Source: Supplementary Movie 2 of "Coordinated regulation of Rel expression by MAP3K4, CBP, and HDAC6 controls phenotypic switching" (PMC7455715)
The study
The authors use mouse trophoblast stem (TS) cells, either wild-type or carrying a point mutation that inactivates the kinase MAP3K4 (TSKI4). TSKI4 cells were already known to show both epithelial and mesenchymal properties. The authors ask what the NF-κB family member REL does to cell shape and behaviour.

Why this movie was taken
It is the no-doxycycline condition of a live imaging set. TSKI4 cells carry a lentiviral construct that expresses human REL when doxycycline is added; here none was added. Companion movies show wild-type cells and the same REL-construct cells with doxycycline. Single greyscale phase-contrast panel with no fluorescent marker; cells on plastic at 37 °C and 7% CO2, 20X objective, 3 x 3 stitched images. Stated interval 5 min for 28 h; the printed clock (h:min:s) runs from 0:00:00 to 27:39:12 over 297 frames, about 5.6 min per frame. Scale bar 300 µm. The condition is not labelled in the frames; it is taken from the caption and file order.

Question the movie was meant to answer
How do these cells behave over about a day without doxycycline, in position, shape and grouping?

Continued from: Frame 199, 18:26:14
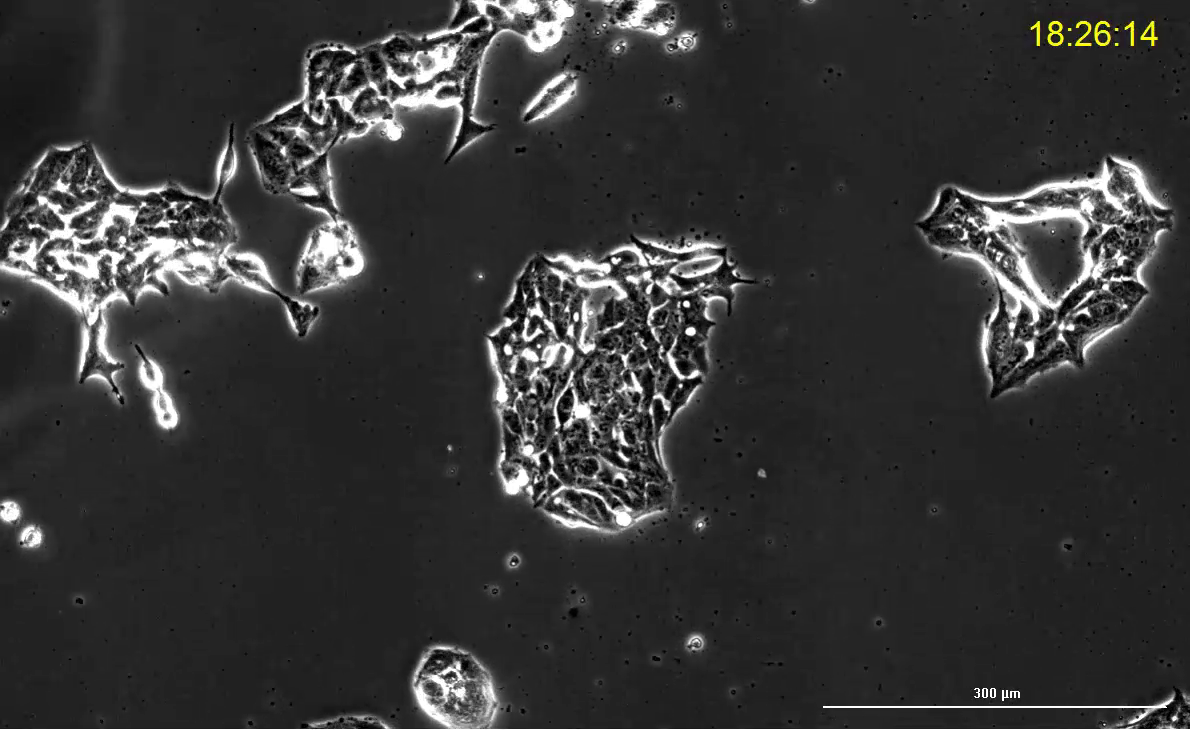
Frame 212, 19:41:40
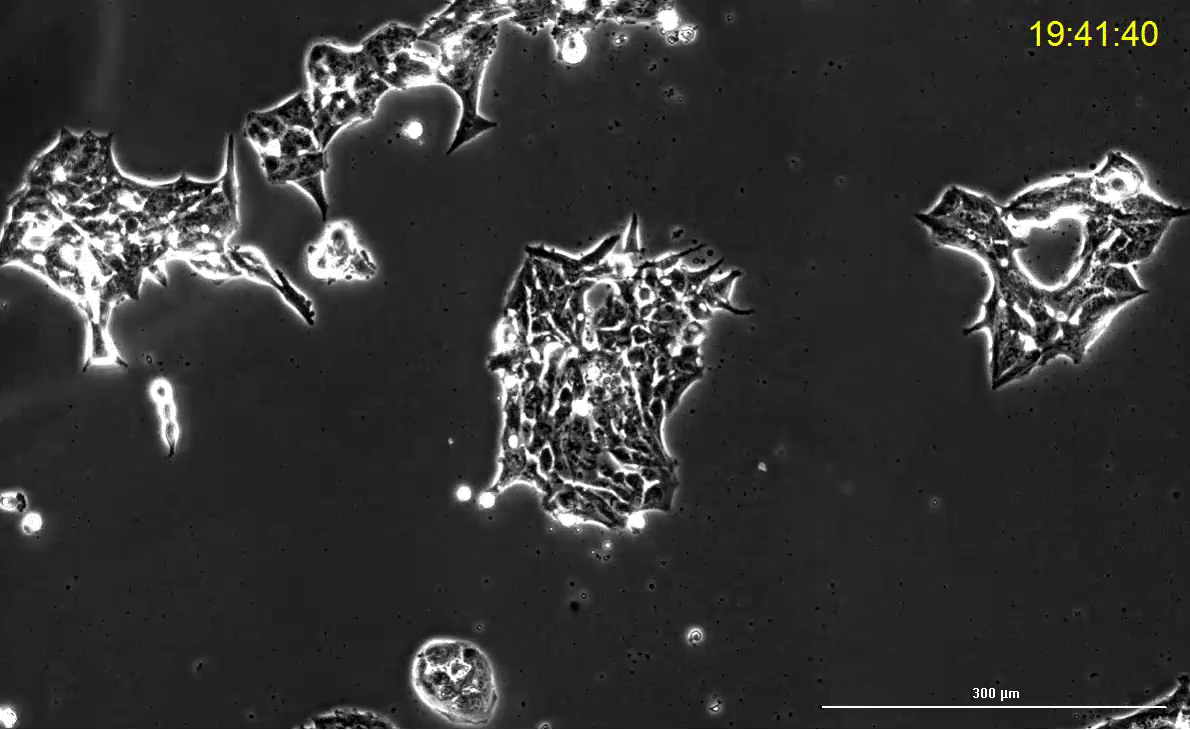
Edge cells in the central colony switch from lying along a fairly continuous border to pushing outward, while the colony itself stays in place. One upper-edge cell rounds by 18:37 and two round cells sit there at 18:49. Pointed protrusions follow by 19:18, with one lengthening through 19:41, so division followed by respreading is likely, though I cannot trace each daughter. At the lower left corner, two bright round cells end up outside the border, consistent with extrusion or lost adhesion.

The isolated oblong cell shortens by 19:30 and rounds against the top group by 19:41, having moved about 40 µm. The granular cell loses its contact with the upper-left cluster by 19:18 and contracts into an irregular shape, so the bridge built hours ago was also reversible.

The right-hand group fills in its lower side, and its gap shrinks from a triangle to an oval, probably through spreading and contraction. One upper cell there rounds up, possibly for mitosis.

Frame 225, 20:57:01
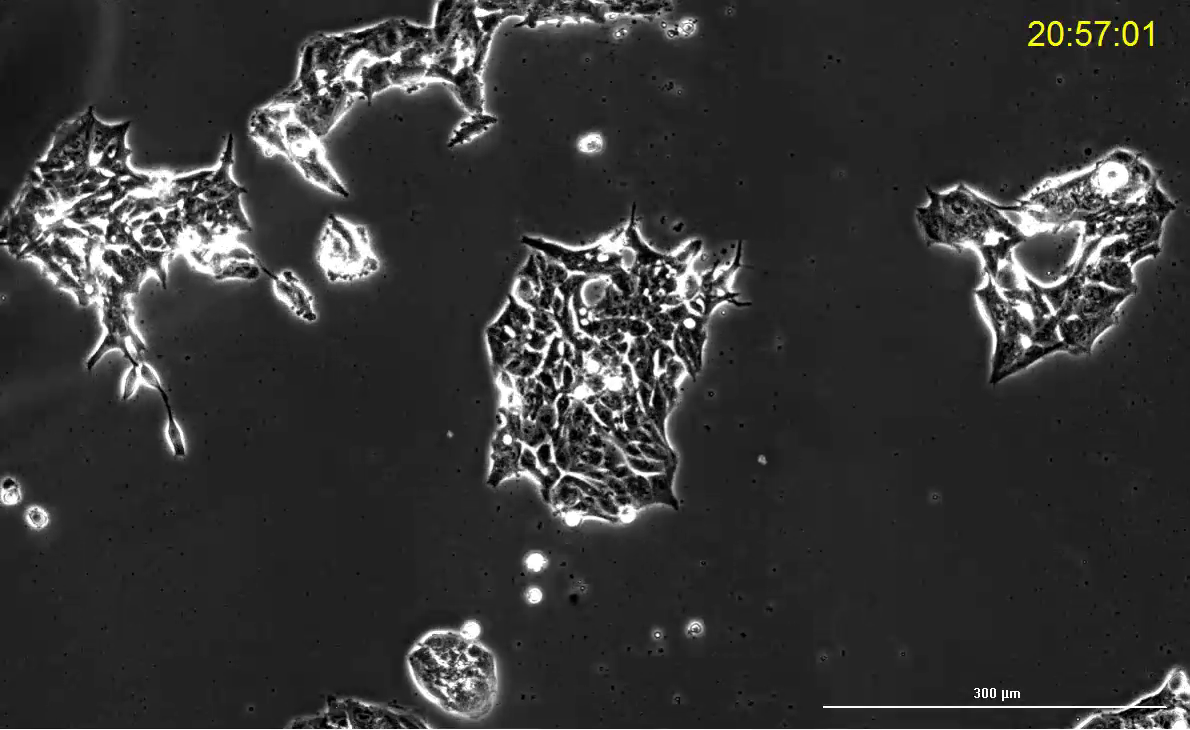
Division is now feeding a chain of loosely connected cells back into a colony. Below the left colony, the uppermost of three cells in a row is round by 19:41 and two by 19:58, making four; by 20:22 three form a Y and the fourth hangs below. The uppermost spindle extends to the colony's lower arm and joins it by 20:45, while the lowest stays linked to one prong through a lengthening strand. Their order in the row makes these two probably the sisters from the earlier division, so the strand may be a persistent midbody bridge, although a stretched contact would look the same.

At the colony's lower right, the end cell thins its neck, separates by 20:04, reattaches by 20:22 and briefly touches the granular cell. It keeps only a fine strand to the colony, again showing reversible adhesion. A spike from the colony's upper right corner likewise touches the upper-left cluster at 20:10 and lets go by 20:22. The cluster then contracts its lower end into elongated cells.

The two round cells shed from the central colony drift away without spreading, supporting lost adhesion rather than migration; the colony itself stays put. The right-hand group's upper cell remains round without visibly dividing, which weakens the mitosis reading.

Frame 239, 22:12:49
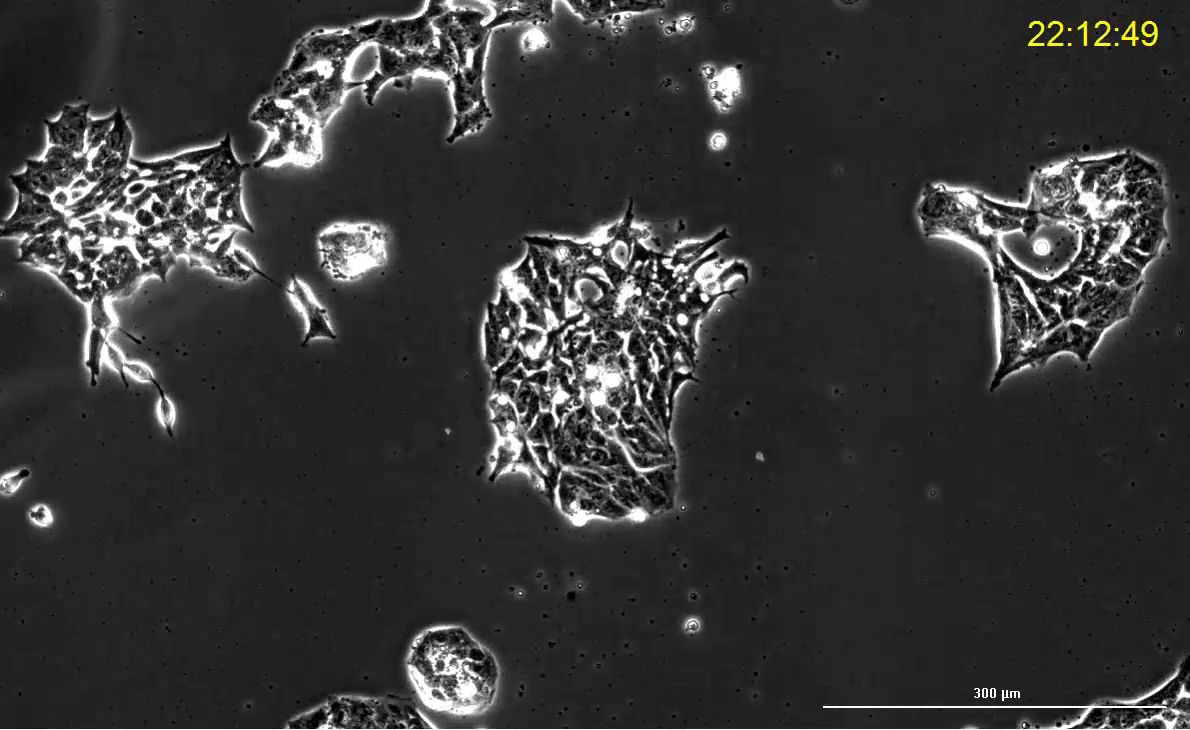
Two large groups renew a contact. The upper-left cluster withdraws its long lower point into a blunt mass by 21:43, then by 22:12 a fine process reaches the left colony's upper-right corner, which touched it only briefly two hours ago. Protrusion is bridging the gap, though adhesion there is untested. The cluster also opens an oval gap along its curved body.

The chain below the left colony shortens as its lowest cell is drawn closer, so its strand probably carries tension; the lengthening seen earlier was reversible. The colony's lower arm bunches and then narrows to a slender leg. Nearby, the tethered spindle's link fades around 21:20 and is clear again by 22:12, its far end now spread.

The right-hand group's round upper cell stays round for more than two hours in all and is no longer distinct by 22:01, leaving respreading or unseen division possible. A small round cell that has clung to the gap's rim since about 20:10 comes free and sits inside the gap by 22:01, probably extruded. The central colony stays put; a loose round cell drifts to its upper edge alongside other floating cells, so passively.

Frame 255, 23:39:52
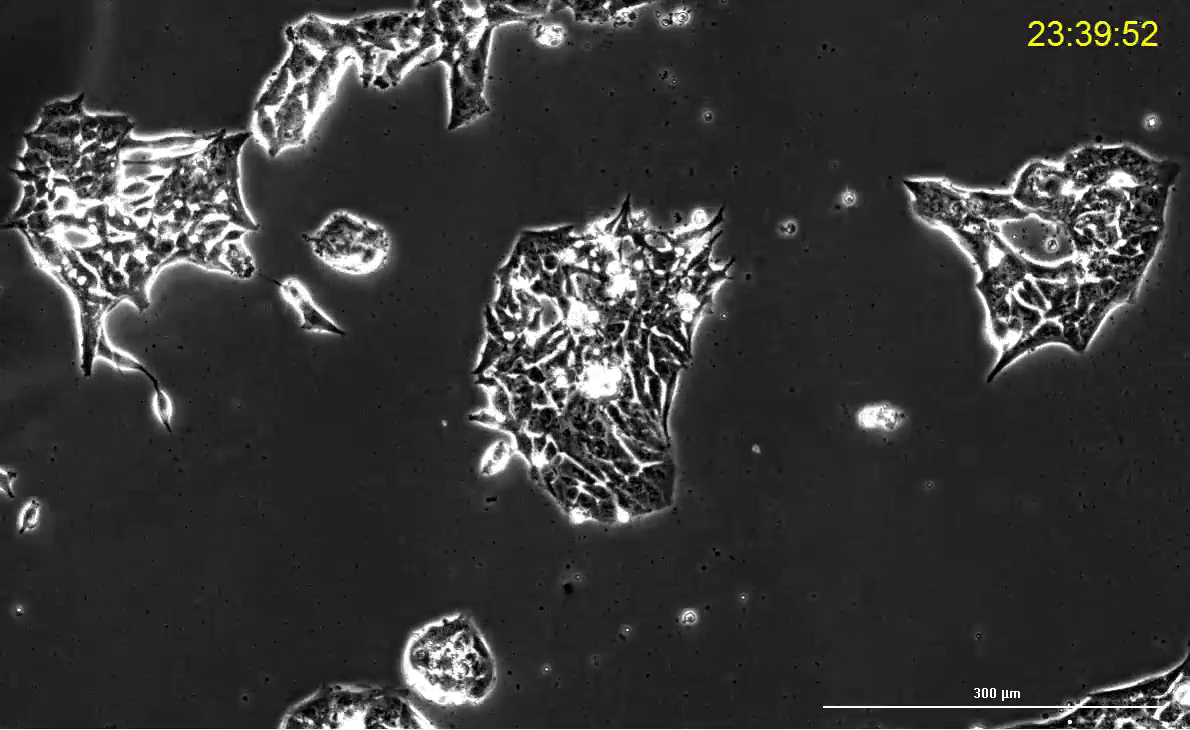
Protrusion and departure are separate steps here: a cell at the central colony's upper right edge reaches out, then pulls back without leaving. It stretches into a slender process by 22:59, holds it through 23:16, then withdraws most of it by 23:39. Probably the tip failed to build lasting adhesions while the base stayed joined to its neighbours. The bright clump passing nearby keeps drifting and is floating, whereas one small round cell lodges on the upper edge without spreading. At the lower left, an oval cell bulges beyond the border but still touches it.

The left colony and upper-left cluster lose their fine bridge by 22:30 and then rebuild it: a fresh process from the cluster meets the colony's corner at 23:10 and shortens into close contact by 23:28, so the first adhesion was weak and the second holds. Long parallel cells with bright clefts appear across the colony's upper side, suggesting tension. The cluster's oval gap is no longer visible, and its contracted end flattens. The tethered spindle keeps its fine link to the colony, while a second cell body splays from its far end by 22:53. The chain also remains connected.

The right-hand group sharpens its corners while its gap narrows around the round cell.

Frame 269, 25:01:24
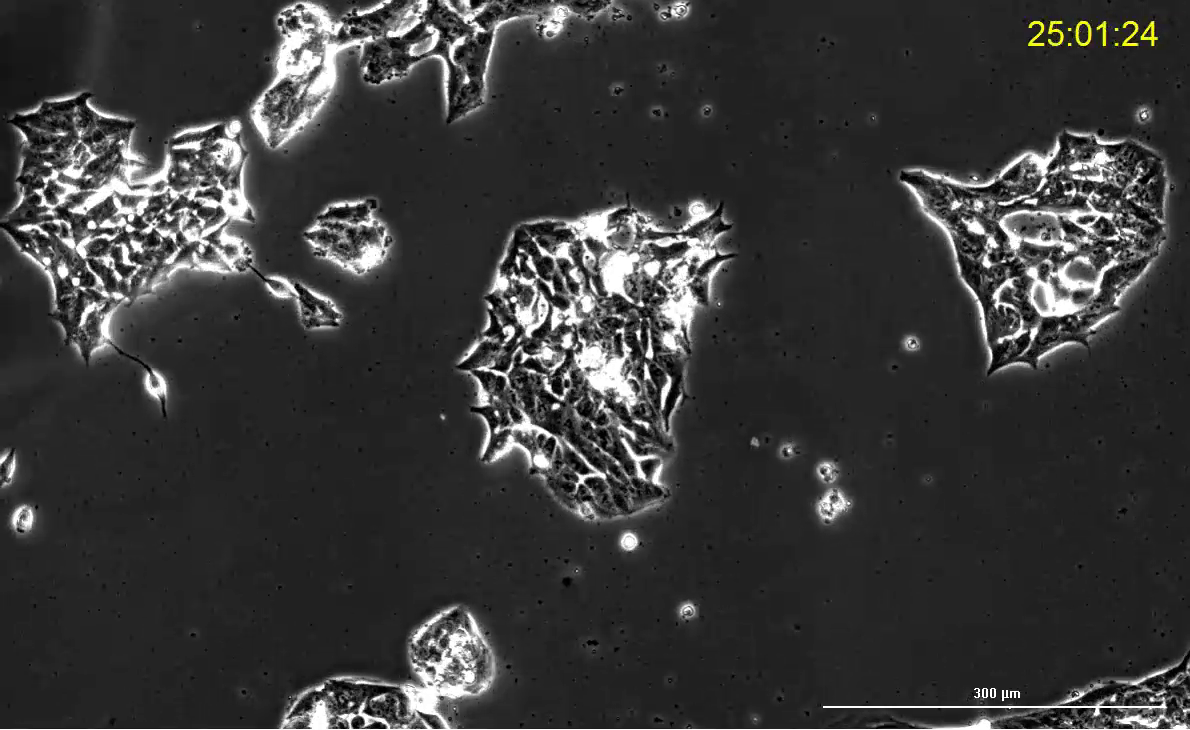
Tension now seems to be outpacing cell-cell adhesion at a few sites, opening groups from within while most of their outer contacts hold. The left colony shows this best: where its parallel cells were stretched, a notch opens in the upper side by 24:09 and widens into a deep cleft by 25:01 as cells shorten to either side. Its corner contact with the upper-left cluster also fails, and the cluster narrows to a thin neck toward the top group. In the right-hand group, new gaps appear below the old one by 24:49, while the rim becomes scalloped between anchored points.

The tethered spindle keeps its link to the left colony, and two cell bodies now lie end to end along it, so the strand has held for hours while the colony's larger corner contact failed. The chain's upper part shortens toward the colony, leaving the lowest cell on a long strand.

The central colony apparently takes back its bulging oval cell, which spreads into a pointed edge by 24:20. A round cell leaves its lower border by 24:49, probably through lost adhesion.

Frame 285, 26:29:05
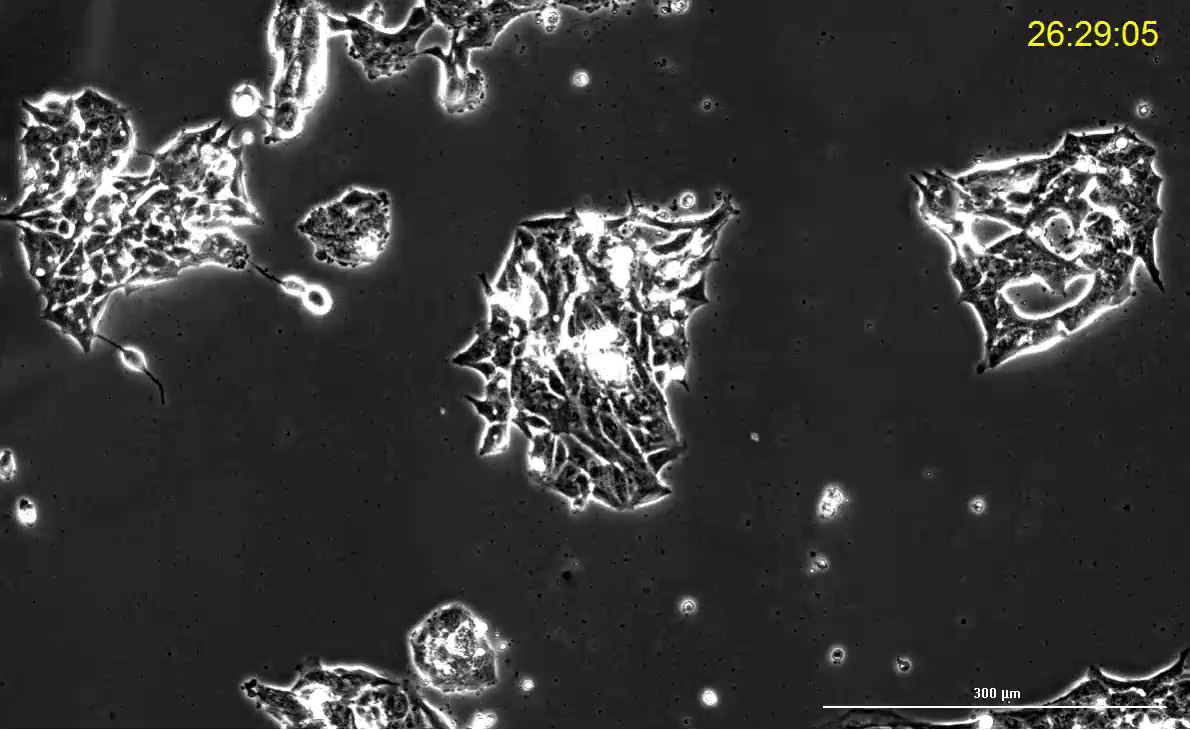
The right-hand group keeps giving way internally while its outer cells hold on. The separate lower gaps join into one crescent by 25:59, and by 26:29 another gap has opened behind the left point, which has shortened and become multi-pronged. Bridging contacts inside are probably failing under traction, while substrate adhesions at the rim keep the group together.

The left colony shows that such openings can reverse: its upper cleft narrows as the lobes spread, and a fine strand crosses its mouth. Below, the lowest chain cell slides roughly 25 µm toward the colony, leaving a long tail behind, so its strand now guides or pulls the cell body. The tethered spindle's outer cell rounds between 26:11 and 26:29, either for mitosis or through lost adhesion.

The central colony stays in place, with elongated, aligned cells in its lower half and a lengthened upper-right process. The round cell it shed drifts away without spreading, supporting lost adhesion.

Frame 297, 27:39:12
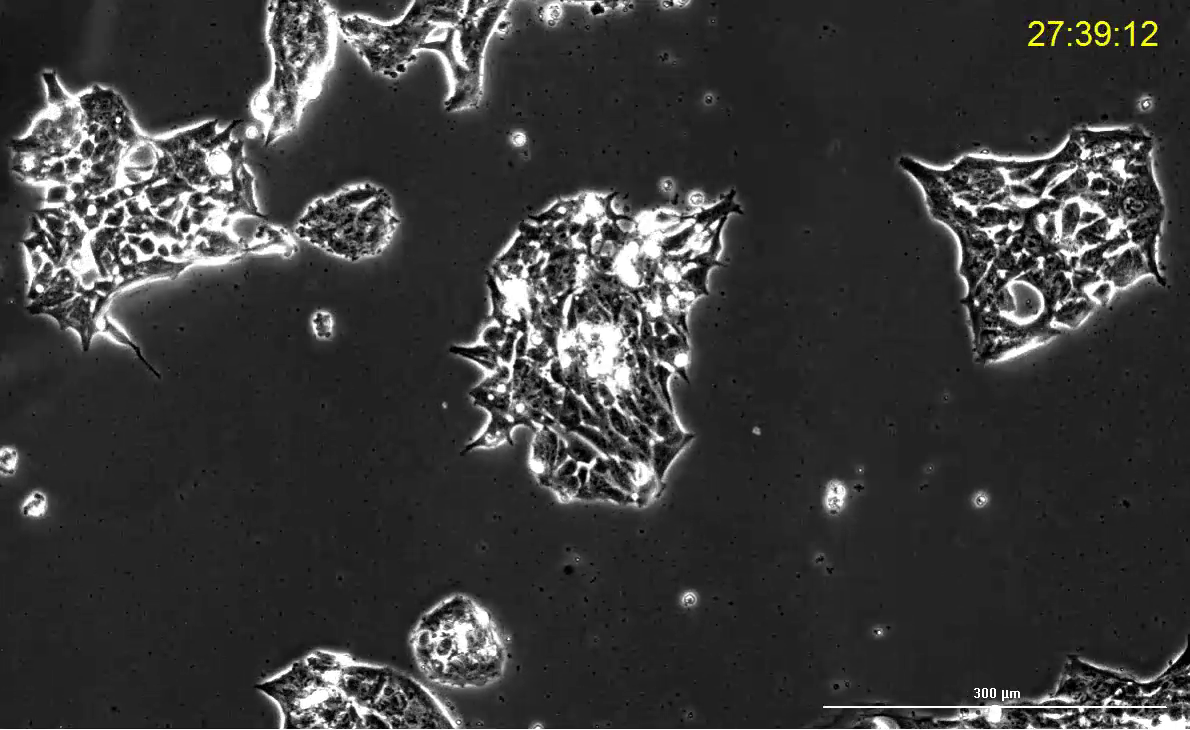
Cohesion wins back ground as the recording ends: cells close the openings that traction had made and draw outliers in. The right-hand group shrinks its lower crescent and upper gaps from 26:40, leaving one main curved cleft by 27:39 while its left prongs merge into a single point, so its internal failure was reversible, as in the left colony. There, the upper cleft seals to a small enclosed pocket.

The tethered spindle's rounded outer cell was in mitosis: it becomes a doublet by 26:52 and its probable daughters elongate apart by 27:04. The upper one, with the tethered cell, is drawn into the colony's tip by 27:15, probably by contraction along the strand; the other is left free, rounds and looks blebbed, perhaps dying. The lowest chain cell also reaches the colony, trailing its tail.

The colony's tip then meets the granular cell, and the central colony stays in place. Without doxycycline, these cells mainly remodel as cohesive groups with protrusive edges; single-cell departures are local and often reversed.

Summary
Uninduced TSKI4 cells live as cohesive groups with motile edges. Adhesion holds neighbours together while protrusion and contractility reshape the borders. At 0:00:00 the population mixes a compact colony, spindles and looser groups. Small clusters then trade cells through short-range crawling, as one cell leaves the left colony by 10:41 and rejoins it by 14:18. Larger groups fuse or gain area: the left colony merges with a neighbouring chain from 10:41 to 12:07, and the central colony's area rises about 2.4-fold, from roughly 22,000 to 52,000 µm², probably through division plus spreading. Its interior alternates between cobblestone and elongated cells. One large flat cell, a presumed giant cell, tapers, contracts at 13:38 and is shed, probably dead. From 23:39 to 26:29 tension opens clefts in the left and right groups, and both largely close by 27:39.

One point affects position. Specks stuck to the plastic shift together by about 90 µm, so the field drifts. Against them the central colony's centre moves only about 15 µm, but its lower edge advances about 70 µm, against about 45 µm at each flank and 25 µm above, so "stays in place" hides uneven expansion.

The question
Without doxycycline, the cells mostly stay in or rejoin groups. Position changes are local: edge cells and small-cluster cells crawl tens of micrometres, while large groups show no sustained travel beyond drift and spreading. Shape is unstable, switching among polygonal, spindle and rounded forms. Grouping rises overall, through merging, division and recapture, although some cells stay isolated.

The movie answers this partly. The frames at 0:00:00, 10:52:35, 18:26:14 and 27:39:12 show the behaviour clearly for one field. Set beside one wild-type field and one doxycycline field, the uninduced edges retreat more: about 2.3 µm of border is lost per 67 minutes, against 0.9 and 0.8 µm, and the companion colonies keep smoother outlines as they grow. One field per condition, with rough outlines, cannot prove what REL does, and this movie cannot show whether the construct leaks or what the junctions contain.

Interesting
First, partners linked by thin strands can be drawn back to a colony, as the lowest chain cell is between 22:12 and 27:39. That chain grew by divisions at about 18:26 and 19:58, and its strand probably joins two sisters, so it may be a persistent midbody bridge; a stretched adhesion would look the same. I am confident of the recapture but unsure of its mechanism. Laser cutting, with tubulin and E-cadherin reporters, would test both.

Second, the right-hand group keeps an internal gap for most of the day, then largely fills it by 27:39 while its rim stays anchored. This could reflect a shifting balance of traction and adhesion, or simply growth. The closure is clear and the cause is a guess; traction force microscopy, myosin inhibition and division blockade would separate these.

Third, the central colony holds a bright central mass at 27:39 that is absent at 10:52. Crowded cells may be stacking, being extruded or dying. Confidence is low because phase contrast cannot resolve layers. Confocal imaging with nuclear, caspase and trophoblast differentiation markers would distinguish these.

